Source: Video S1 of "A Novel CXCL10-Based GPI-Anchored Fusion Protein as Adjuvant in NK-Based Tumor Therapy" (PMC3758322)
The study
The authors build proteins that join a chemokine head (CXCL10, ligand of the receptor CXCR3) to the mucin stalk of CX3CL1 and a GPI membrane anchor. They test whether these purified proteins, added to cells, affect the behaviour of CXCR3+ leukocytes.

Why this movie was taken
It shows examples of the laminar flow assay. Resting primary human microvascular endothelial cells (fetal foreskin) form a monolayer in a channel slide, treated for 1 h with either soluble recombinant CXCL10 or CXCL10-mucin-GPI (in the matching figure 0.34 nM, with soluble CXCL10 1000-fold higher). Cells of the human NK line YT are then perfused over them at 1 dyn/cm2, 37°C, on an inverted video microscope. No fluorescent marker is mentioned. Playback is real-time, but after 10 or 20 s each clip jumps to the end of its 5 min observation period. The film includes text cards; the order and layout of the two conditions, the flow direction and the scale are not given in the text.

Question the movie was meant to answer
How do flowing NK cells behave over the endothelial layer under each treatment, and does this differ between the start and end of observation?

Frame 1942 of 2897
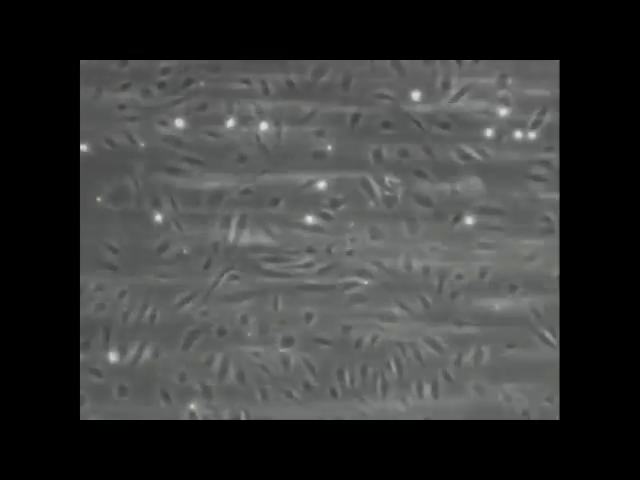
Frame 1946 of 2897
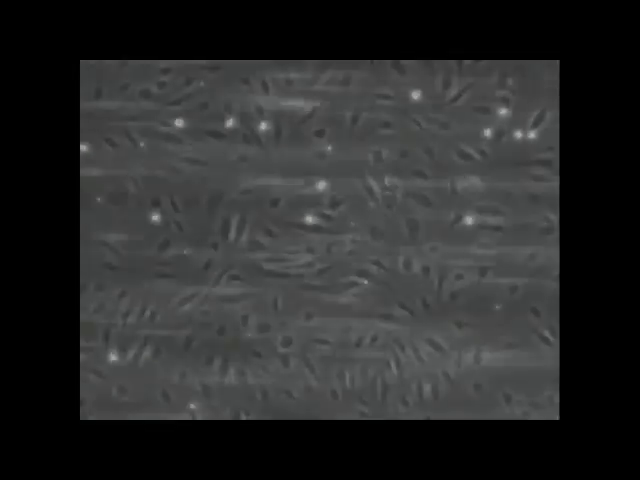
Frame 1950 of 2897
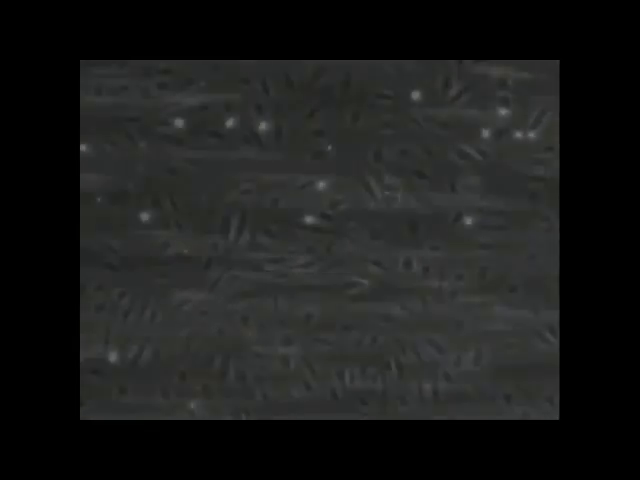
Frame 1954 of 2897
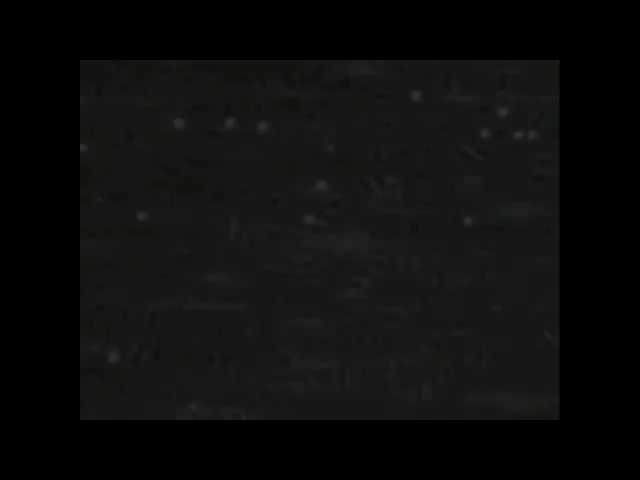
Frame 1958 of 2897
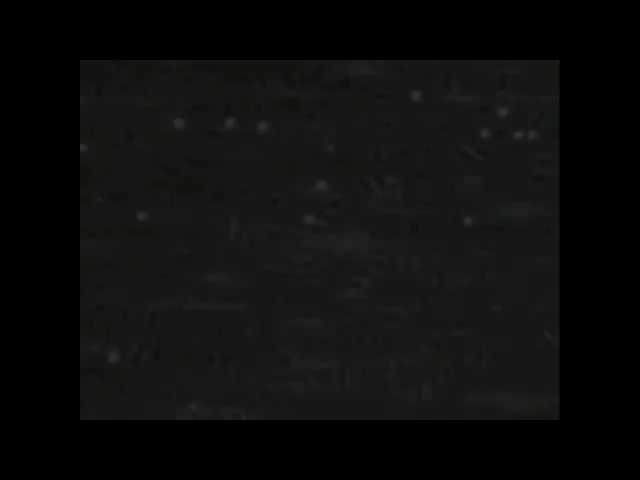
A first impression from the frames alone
Newly caught cells often settle just downstream of an already captured cell. Seen: one cell appears just downstream of the pair between frames 1904 and 1942, and another just downstream of the large clump by 2092. By 2280 a third lies just downstream of a mid-sheet arrested cell and creeps on slowly, while the struck cell stays within a small fraction of a diameter of its place. Inference: three cases on the same side suggest that an incoming cell touches a captured one, loses speed, and is delivered to the endothelium in its lee. A sticky patch alone would predict arrivals upstream and beside as well. The struck cell's stillness suggests its bonds can absorb a collision as well as drag. Few events were available, and a swap of cells between sampled frames remains possible.

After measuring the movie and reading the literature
NK cells bump captured cells, then stop downstream
In one flow-chamber film, 8 of 16 newly arrested NK cells seemed to touch an already captured cell (5 of them clearly) before stopping downstream of it, which looks like the known effect called secondary capture, although it is untested whether the touch causes the stop.

What is missing comes first. The test that would show cause, arrest rate with and without collision, failed. Inert obstacles, a dilute suspension and blockade of YT-YT contacts would need new experiments. A row-shuffle test came out against a special role for the captured cells (p=0.21), and in Video S2 2 of 2 contacts did not lead to arrest.

The movie shows YT NK cells carried right to left over endothelium treated with CXCL10-mucin-GPI. The reader's three cases are real. At 1921 a cell lies against the lee of the early pair, and rests 22 px on at 1926. At 2071 a cell stops on the downstream tip of the clump and stays. At 2266 a streak lies against the upstream side of a mid-sheet cell, and a new cell is then 20-24 px beyond it.

Tracking gave 16 clear arrivals over both clips. Five had a sharp cell touching a captured one first, three more only a touching streak, one is equivocal, and seven had no visible contact. Six of 16 rested just downstream; none rested upstream. In clip 1 four of 12 lay in the lee zone against under 0.5 expected. The upstream zero is weak, since about 0.3-0.5 was expected. Six of 12 had a captured cell upstream in their lane, 1.78 expected (p=0.003; 5 of 11, p=0.014, without the reader's case). Five of seven readable struck cells moved under 1 px, which argues against a swap; two kept rolling.

The reading is partly supported. Contact before arrest is seen in five events and probable in up to eight. That contact slows the cell and so causes the arrest is inferred, at about 0.65. "In its lee" is too narrow, since two cells rested about 85 and 150 px further on. Preferred lanes may contribute, and a YT-YT bond cannot be told from mechanical slowing.

The source paper counts cells per mm2; Figures 4 and 5, the text passages and the part of the supplement read do not discuss this. The nearest opened paper, PMC3281875, already reports capture on the downstream side of adherent neutrophils for tumour cells, and PMC8113856 describes homotypic secondary capture of neutrophils. What remains new is the cell type and substrate, in one field of one movie.

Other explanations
1. Favoured flow lane or sticky row. For: arrivals share rows (y about 122-124 and 218-222); row-shuffle p=0.21. Against: five clear contact frames; no excess of captured cells downstream in the lane (2, 2.18 expected). About 0.2 as the whole story; may well contribute.

2. Hydrodynamic slowing in the lee without any bond or needed contact. For: an adherent cell lowers local shear and drag (PMC3281875). Against: cells visibly touch in 5 of 16; B and P rest well outside the lee. About 0.1 alone.

3. Cell swap. For: 5-frame gaps. Against: struck-cell centroid unchanged within 1 px in A, B, E, F and G, and both cells side by side in consecutive samples in A, B and F. About 0.03.

4. Chance overlap of a passing streak with a captured cell. Possible for D, G and P (3 of 16); unlikely for the five clear events. About 0.02 as the whole story.

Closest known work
Nearest, opened: PMC3281875. It states that moving tumour cells tend to be captured by an adherent neutrophil on its downstream side, not upstream or lateral, and links this to longer contact time and lower drag. Same: downstream bias after meeting an adherent cell. Differs: tumour cell on neutrophil, held by it; here YT on YT, mostly released to rest further on.

PMC8113856 (opened): homotypic secondary capture of neutrophils through L-selectin-PSGL-1. Same: a captured leukocyte recruits one from flow. Differs: neutrophils on inflamed, selectin-bearing endothelium.

PMC4569560 (opened): simulation of melanoma-neutrophil collision and bonding.

Left as new: only the cell type and substrate (YT line, resting endothelium, CXCL10-mucin-GPI), from one movie. Neutrophil strings and hydrodynamic recruitment simulations are recalled from memory, not opened. Searches found no YT or NK report; they cover openly licensed titles and abstracts only.

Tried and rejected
- Row-shuffle test: not significant, p=0.21.
- Upstream zero: 0 against 0.29-0.53 expected, not informative alone.
- Count of collisions that did not lead to arrest: script error, so arrest per collision is unknown.
- Caption-text tracks excluded.
- Re-arrests of detached cells (1501, 1651) not counted as new.
- Jumps within the clump and doublets (2091, 2101, 2201, 2221, 2231) and the lower-left cluster (2096) are relabelling or separation.
- rhCXCL10 clip: persistent spots are present throughout or are text; no test of inert obstacles.
- N (1706-1726): streak about 30 px beyond a captured cell; left equivocal.

